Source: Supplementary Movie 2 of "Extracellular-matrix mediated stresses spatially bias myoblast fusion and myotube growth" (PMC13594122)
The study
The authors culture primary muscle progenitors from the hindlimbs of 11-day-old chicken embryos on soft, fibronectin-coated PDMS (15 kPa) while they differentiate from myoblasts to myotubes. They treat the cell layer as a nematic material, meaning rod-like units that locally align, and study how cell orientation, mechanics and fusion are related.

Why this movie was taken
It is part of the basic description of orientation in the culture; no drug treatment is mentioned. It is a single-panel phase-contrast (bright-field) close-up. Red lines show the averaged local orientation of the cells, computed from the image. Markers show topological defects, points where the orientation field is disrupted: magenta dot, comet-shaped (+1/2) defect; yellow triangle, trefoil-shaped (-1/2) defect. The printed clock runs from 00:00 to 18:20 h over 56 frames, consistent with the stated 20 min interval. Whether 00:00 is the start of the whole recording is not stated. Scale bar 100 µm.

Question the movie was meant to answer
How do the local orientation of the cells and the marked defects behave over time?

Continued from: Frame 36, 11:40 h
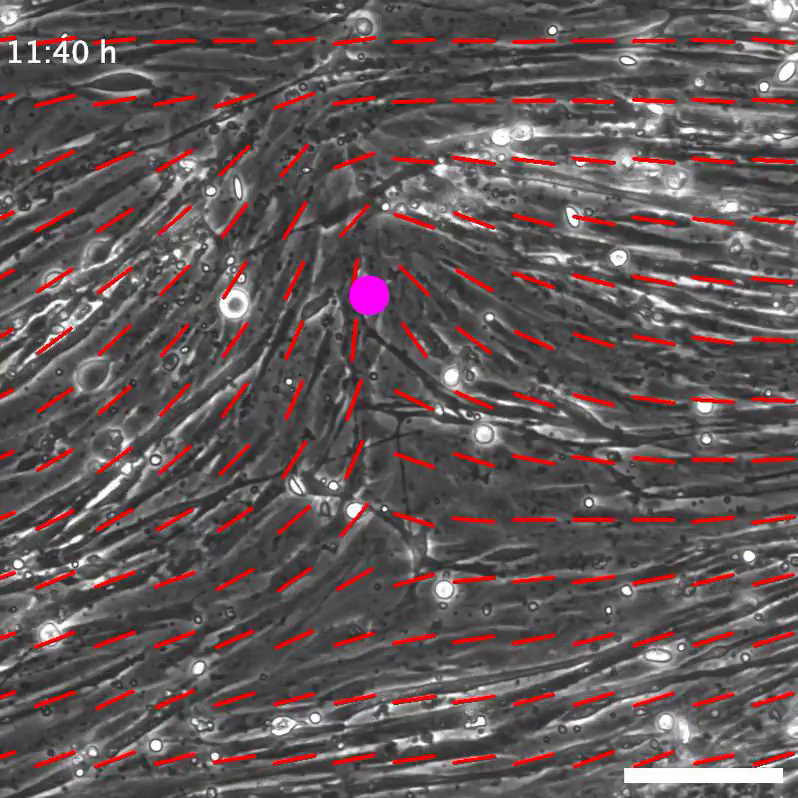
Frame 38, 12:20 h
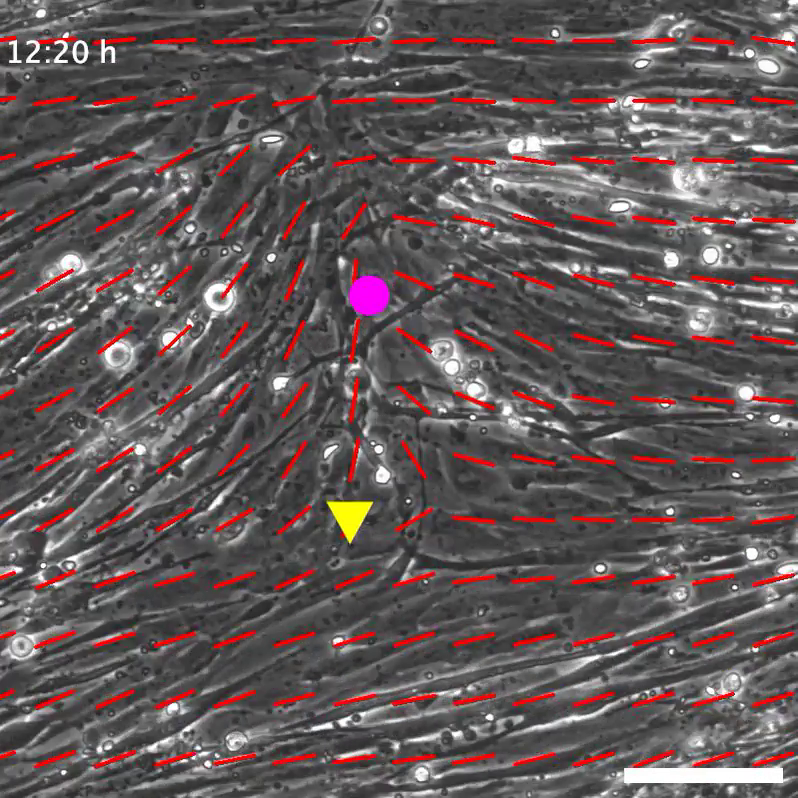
The lower stream has recovered its lengthwise order below mid-height, leaving one trefoil at the foot, but the cap comet is moving down toward it. By 12:00 cells along the midline and just to its right had steepened, so the mid-stream trefoil of 11:40 was gone and the foot trefoil was marked again. By 12:20 the right foot had flipped from the right flank's slant to the left fan's, yet lengthwise cells still meet the lower band there.

The comet's marker has held since 11:40, but its winding has dropped by about 60 µm, tailward, at roughly 90 µm/h. It now lies about 95 µm above the foot trefoil instead of the 140 µm between markers. Cells on its right have flattened toward crosswise, and a long, branched dark cell spans the midline obliquely near it, so such bridging cells may help tip the local average.

Higher up, beneath the cap, directions begin to wind as another comet and trefoil, roughly 35 µm apart and unmarked. Steep cells there are probably re-forming a short lengthwise stretch. Several rounded cells cluster on the right flank, possibly dividing, detaching or dying. I see no clear fusion.

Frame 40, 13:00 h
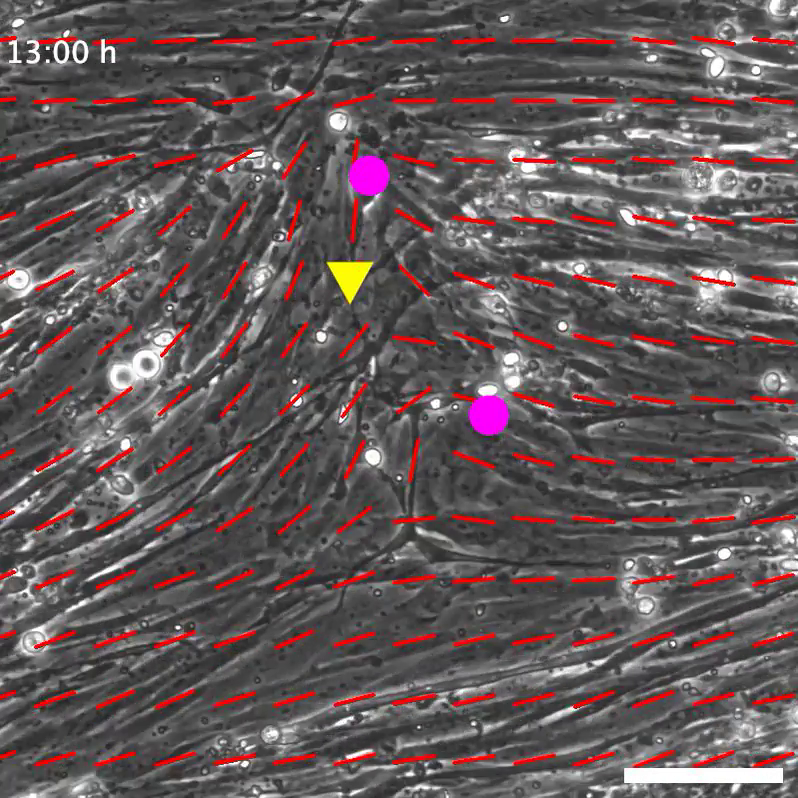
The lengthwise stream has split into two short stretches, because the left fan's slanted order now crosses the midline and meets the right flank at mid-height. By 12:40 two comets and two trefoils were marked. One comet caps the lengthwise cells at the right foot, where a branched cell sends a long process upward; it lies only about 50 µm from the foot trefoil. The other comet sits back at the cap, about 65 µm above a trefoil at the base of the upper stretch, where steep order has returned.

Which comet is the original cannot be decided. The cap comet may have jumped up while a new one formed below. Equally, the old comet may have continued the tailward descent seen at 12:20 and become the lower one, with a fresh pair opening above it. The unbroken downward series favours the second reading. Either way, the extra pair needs only local turning, and oblique dark processes spanning the break may help relay the slant.

Both comets and the upper trefoil are still marked at 13:00. The foot trefoil lost its marker, yet directions still wind as a trefoil below the lower comet, so missed detection is likelier than annihilation. I see no clear fusion.

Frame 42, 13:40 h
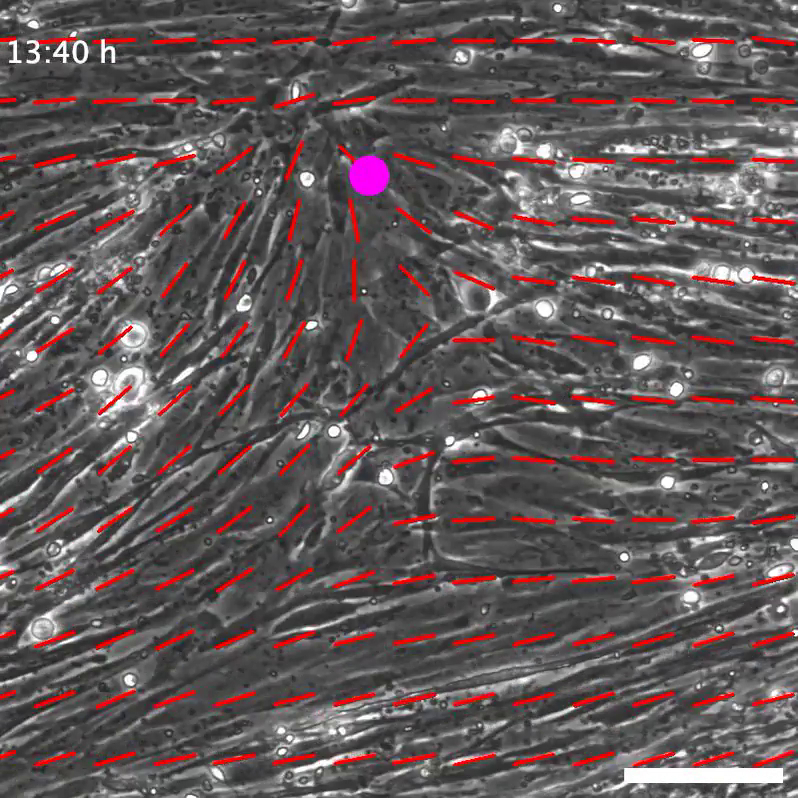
The layer has simplified: the lower stretch of the stream gave up its lengthwise order, so the break noted at 13:00 healed. By 13:20 cells at the right foot read with the left fan's shallow slant, which bends smoothly into the right flank. The lower comet vanished, and directions at the foot no longer wind as a trefoil, so these two probably cancelled. They had come from about 95 µm apart at 12:20 to about 50 µm at 12:40 and 13:00, so a visible approach preceded this loss. It is uncertain whether the comet that cancelled was the original one. The branched cell there still holds a lengthwise process, but is now outweighed by crosswise neighbours.

The upper trefoil held at 13:20 and lost its marker by 13:40. Its winding persists farther down and to the right, now about 100 µm from the cap comet rather than 40 µm, as lengthwise order regains ground below the arch. Left-fan slant reaches that spot alongside a long, dark oblique profile. The comet marker stays put.

The long bridging profiles could be migrating myoblasts or early myotubes; I see no clear fusion.

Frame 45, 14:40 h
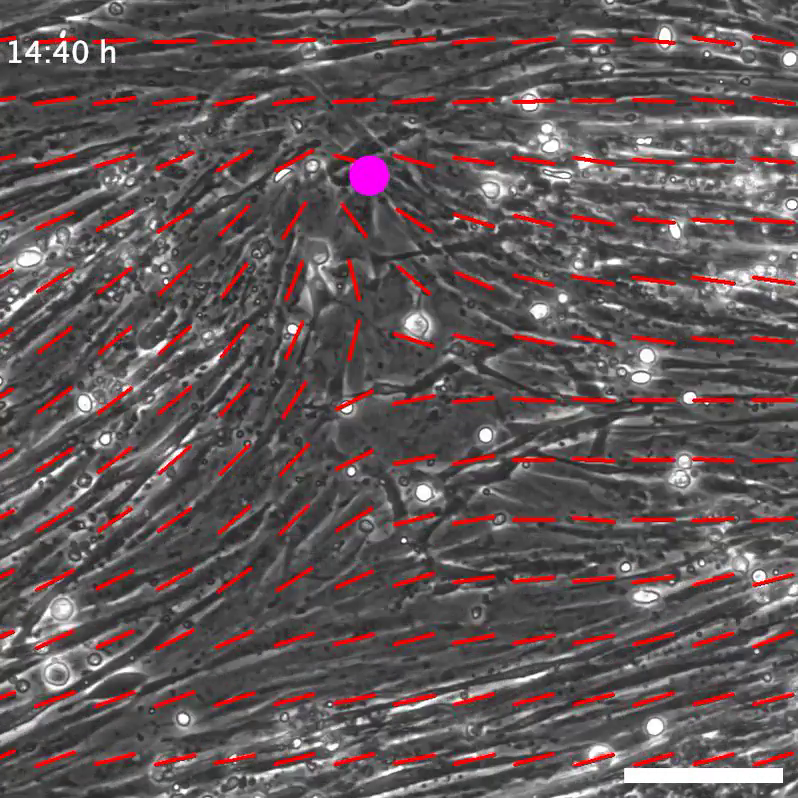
Lengthwise cells have regained ground just below the cap while the right flank holds the midline lower down, so the comet and trefoil have drawn apart. The trefoil's marker returned at 14:00 and 14:20 about 65 µm below the comet marker, and is gone again by 14:40. Its winding stayed nearly in place throughout; it was the comet that dipped by about 20-25 µm and then rose back, so their separation went from roughly 65-75 to 100 µm. Steep midline cells meet right-flank cells almost at right angles there, an ambiguous turn that coarse detection could miss. The pair has therefore separated rather than annihilated, despite 40 min in proximity.

At the cap, cells on the left have tilted toward crosswise again. At the right foot, the branched cell lost its upright process by 14:20, and long oblique profiles now dominate there, probably by retraction and turning under crowding. A broad, flat cell occupies the midline below the clash, likely giving weak guidance. I see no clear fusion.

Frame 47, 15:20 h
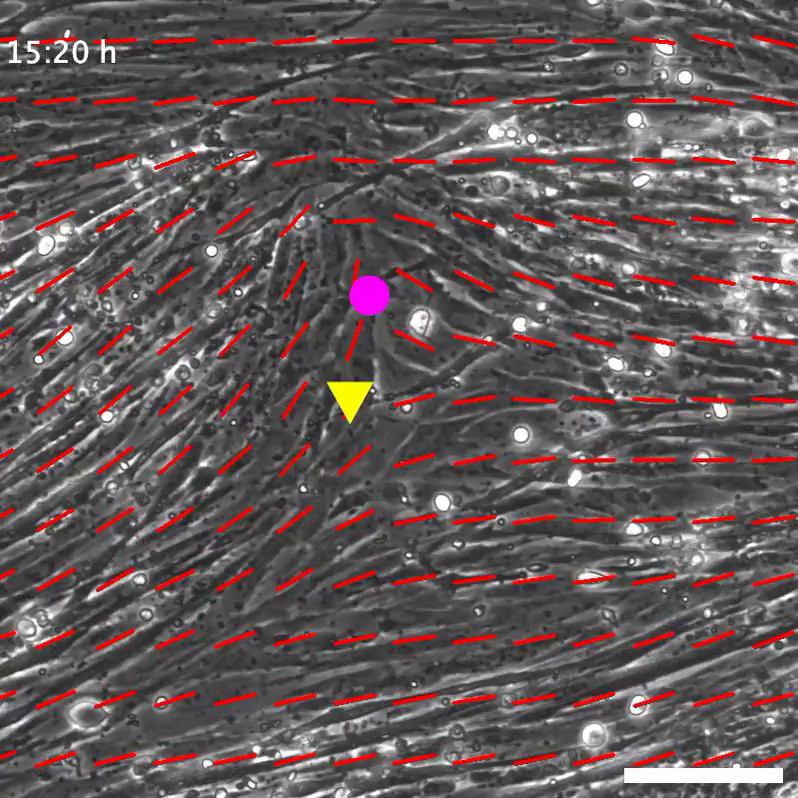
The crosswise layer is again closing over the cap of the lengthwise stream. At 15:00 the cells beneath the arch were still steep; by 15:20 they lie crosswise, and a long dark cell from the left fan crosses obliquely above them. The comet marker has jumped about 75 µm down the midline, but directions actually wind some 30 µm above it, where thin lengthwise cells still end. Turning at the cap, perhaps led by such bridging cells, fits this better than one cell group travelling.

Lower down, midline cells briefly took the right flank's crosswise slant at 15:00, which brought the trefoil's winding to about 55 µm from the comet. Steep order then recovered and the two reopened to roughly 95 µm by 15:20, so the 70 µm between the markers understates the gap. The trefoil marker has returned close to where directions wound at 14:40, supporting missed detection over annihilation. This approach reversed like earlier ones, so attraction remains unproven.

A rounded cell beside the comet persists without resolved daughters. I see no clear fusion.

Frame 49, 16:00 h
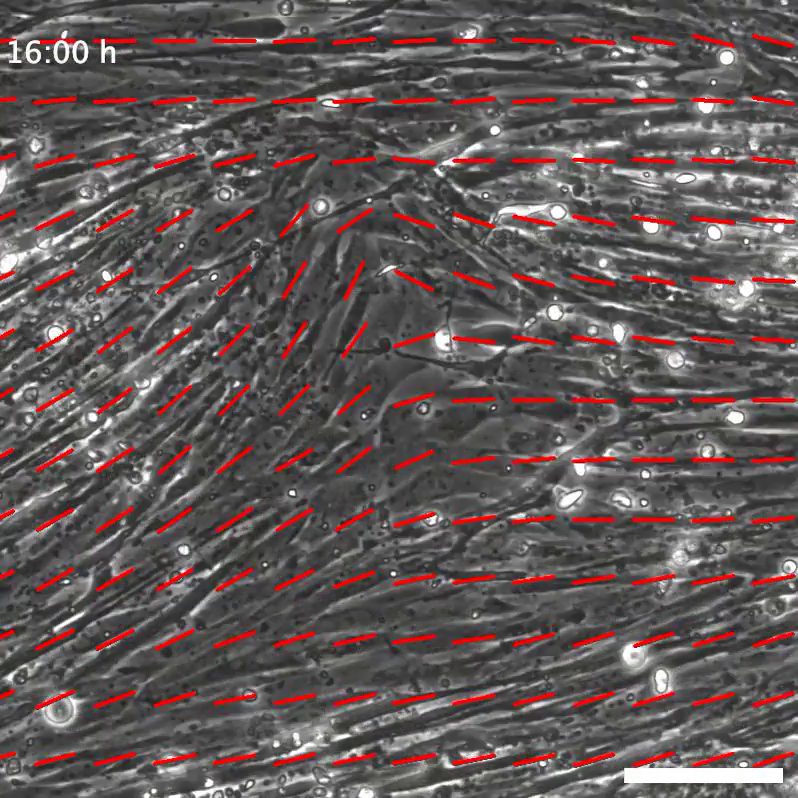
The left fan and right flank have now joined in one continuous bend, and the remaining lengthwise core of the stream has been lost as a separate domain. The comet and trefoil markers held about 70 µm apart through 15:40, then both disappeared by 16:00. The finer winding shows them roughly 60 µm apart at 15:40 after some 95 µm at 15:20, a distance they had reached before without cancelling. In earlier disappearances the surrounding directions still wound as separated defects. Here only one nearly exact right-angled step between neighbours remains under the peak, and the cell texture passes from left-fan slant through crosswise to right-flank slant, so mutual cancellation is likelier than missed detection. Local turning again explains this better than a steady, measurable attraction.

At 15:40 thin, steep cells still fanned below the comet. By 16:00 the midline cells lean further into the left fan, and a long dark process runs crosswise below a broad, flat cell. That process probably helps bridge the domains, while the flat cell gives little guidance. The right-angled step under the peak means a small turn could recreate the pair. I see no clear fusion.

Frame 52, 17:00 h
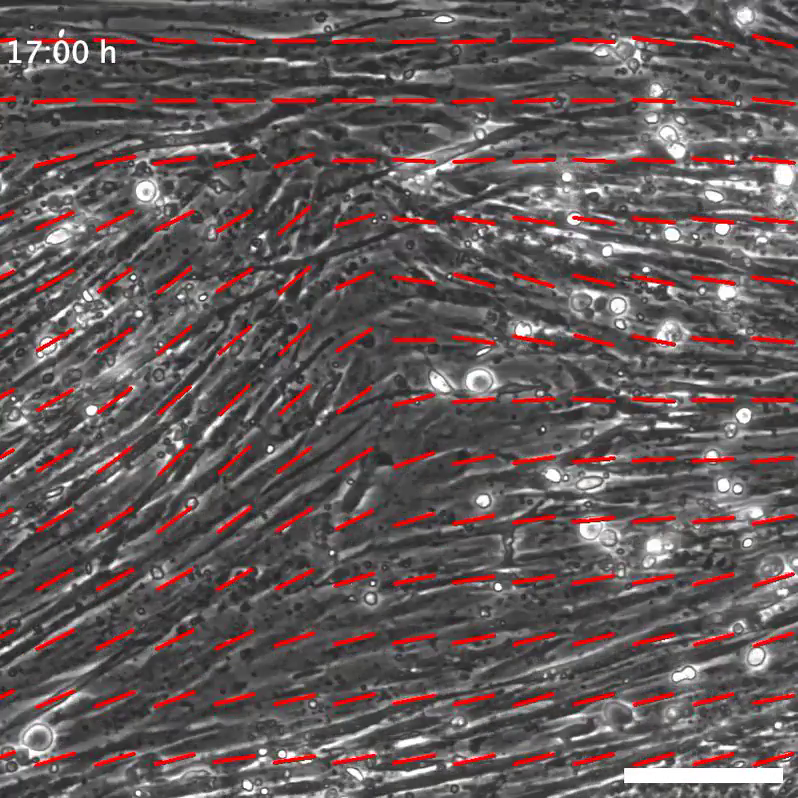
The layer is consolidating its defect-free bend: no marker has returned for an hour, and directions now pass smoothly from the left fan through crosswise into the right flank. This strengthens the case for cancellation at 16:00 over missed detection. At 16:20 midline cells under the peak were still steep and met right-flank cells almost at right angles. By 16:40 they had tilted sharply toward crosswise, and by 17:00 the neighbouring directions there differ by only about 30-40°. A small turn could no longer easily recreate the pair.

Long dark cells still bridge the domains obliquely under the arch, and slender cells below them now curve through the bend where broad, flat cells had lain. Contact with these neighbours probably guides turning and locks in the new order.

One short, steep profile remains lower on the midline but is outweighed locally. A large cell that rounded near the midline by 16:20 has shifted about 25 µm down without resolved daughters, so it may be mitotic or loosely attached. I see no clear fusion.

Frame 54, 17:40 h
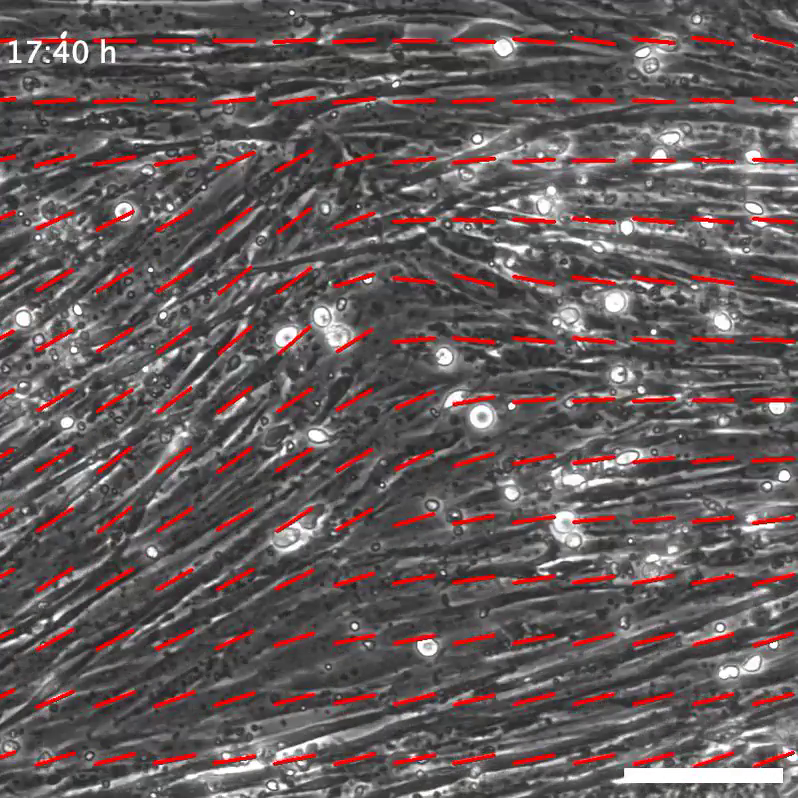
The layer is relaxing its bend further, spreading the turn over more cells, and it remains defect-free for nearly two hours after the pair's cancellation. The left fan's cells next to the midline have eased from about 45° to nearer 35-40° at mid-height, while their slant reaches higher into the crosswise band and slightly across the midline under the cap. The sharpest remaining kink still lies where the fan meets right-flank cells at mid-height, but these differ by only about 30°, so contact guidance can probably keep them aligned.

A long dark cell still bridges this bend beneath the cap. The short, steep profile lower on the midline is no longer evident, removing a local holdout; a bright-edged cell appeared nearby at 17:20 and a rounded cluster lay there by 17:40, perhaps through detachment or division.

The large rounded cell has slid another 20 µm or so, still without resolved daughters after 80 min, which favours loose attachment over ordinary mitosis. I see no clear fusion.

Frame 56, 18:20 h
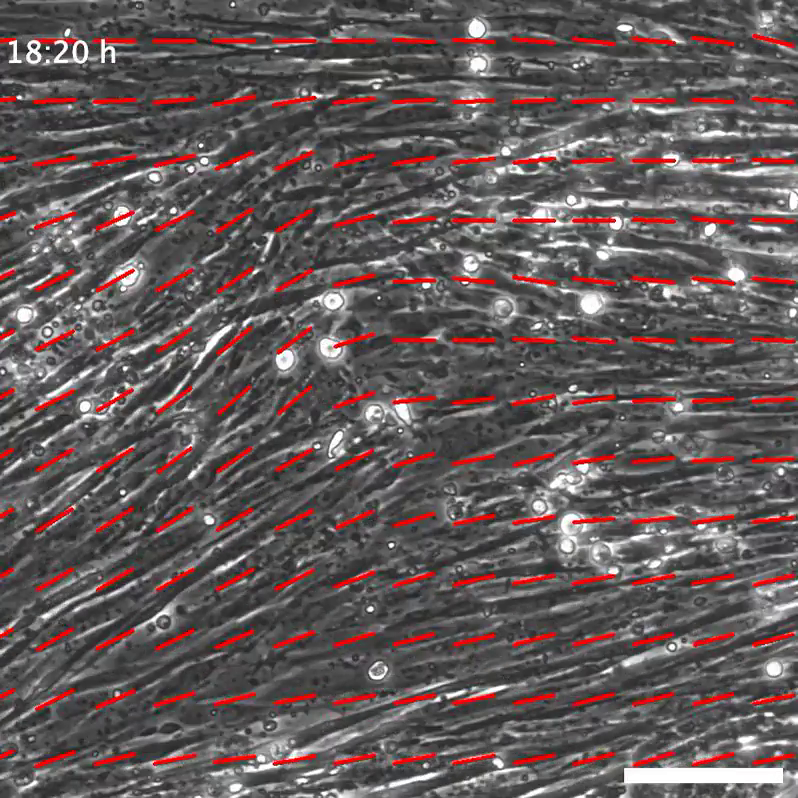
The layer keeps its defect-free bend to the end, 2 h 20 min after the pair disappeared. Right-flank order has advanced slightly across the midline at mid-height: averaged directions there fell from about 25-30° to nearer 15-20°, while adjacent fan cells stayed steep. The kink has therefore shifted left rather than vanished, and at roughly 20-25° neighbouring cells can still follow one another around it. Above, long dark cells now curve continuously from the fan under the cap, probably spreading the turn through contact guidance.

Small bright cells slid up to about 55 µm toward the fan while a neighbour moved the opposite way, so they are probably loosely attached and say little about layer flow. The large rounded cell became oval at 18:00 and was gone by 18:20; without resolved daughters, detachment, respreading or delayed division all remain possible.

Overall, defects here moved mostly by local reorientation, with repeated reversals before the final cancellation. I see no clear fusion.

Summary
Chick myoblasts crawl along their long axes and turn when neighbours block them, so alignment spreads through the crowded layer and local mismatches become defects. At 00:00 a lengthwise stream met crosswise and oblique domains, with a comet at its cap and a trefoil near its foot, about 300 µm apart. The comet moved tailward by about 60-75 µm until 01:20, then stalled near the same place until about 09:00, with reversals of up to 30-40 µm at the cap. A pair in a loose patch closed up and cancelled at 02:20-02:40. From 05:40 the left fan and right flank invaded the stream; from 09:20 extra comet-trefoil pairs opened and closed inside it. From 11:20 a comet again descended, and by 13:20 the foot trefoil had cancelled with the nearest comet. A comet and trefoil higher up remained, about 60 µm apart at 15:40, and were gone by 16:00, leaving a smooth bend that relaxed until 18:20. Contact guidance and local turning, with bridging cells helping, probably drove this ordering. I saw no clear fusion, so its relation to fusion remains open.

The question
Partly answered. Local orientation became smoother: several clashing domains at 00:00 became one continuous bend by 18:20. Comets were motile at times, with tailward descents at 00:00-01:20 and 11:20-13:00, separated by hours of near standstill. Opposite defects met and cancelled at 02:20-02:40, 13:00-13:20 and 15:40-16:00; the first two losses followed a visible approach, while the last pair's distance fluctuated between about 55 and 100 µm. No defect returned by 18:20. The pair lost at 16:00 may not be the pair seen at 00:00: the descending comet of 12:00-13:00 may have cancelled with the original trefoil while a fresh pair opened at the cap. Markers jump on a coarse grid, switch between neighbouring defects and sometimes drop out while the winding persists (10:40, 14:40). Marker jumps therefore give no speeds, and attraction cannot be judged from this one field.

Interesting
1. The comet moved tailward at roughly 50 µm/h, stalled for nearly 8 h, then a comet descended again. In contractile C2C12 layers most comets move tail first, while some are held nearly stationary by matrix the cells deposit [PMC10019763]. A similar hold could explain the stall; competing domains are an alternative. Confidence in the stall is good, in its cause low. Traction maps with fibronectin and laminin staining, with and without blebbistatin, would test it.

2. Broad, flat cells lay at the midline clash (10:00, 14:40), with dark, branched cells running across them and across the cap. Flat cells may give weak guidance while branched ones relay direction, or the dark cells may be crawling over the layer, as head cells do in crisscross C2C12 bilayers at stationary comets [PMC10019763]. Phase contrast cannot tell which. Confocal height imaging, sparse membrane labels with desmin or MyHC and fibroblast markers, and ablation of bridging cells would.

3. Cells became more slender and tightly packed while local alignment strengthened, mostly between 00:00 and 05:40; afterwards its average changed little, although the defects were still being resolved. Crowding, elongation or undetected fusion could drive the early ordering, or result from it. Confidence in the timing is moderate, in its cause low. Nuclear and membrane reporters, varied seeding density and a fusion block would separate these.

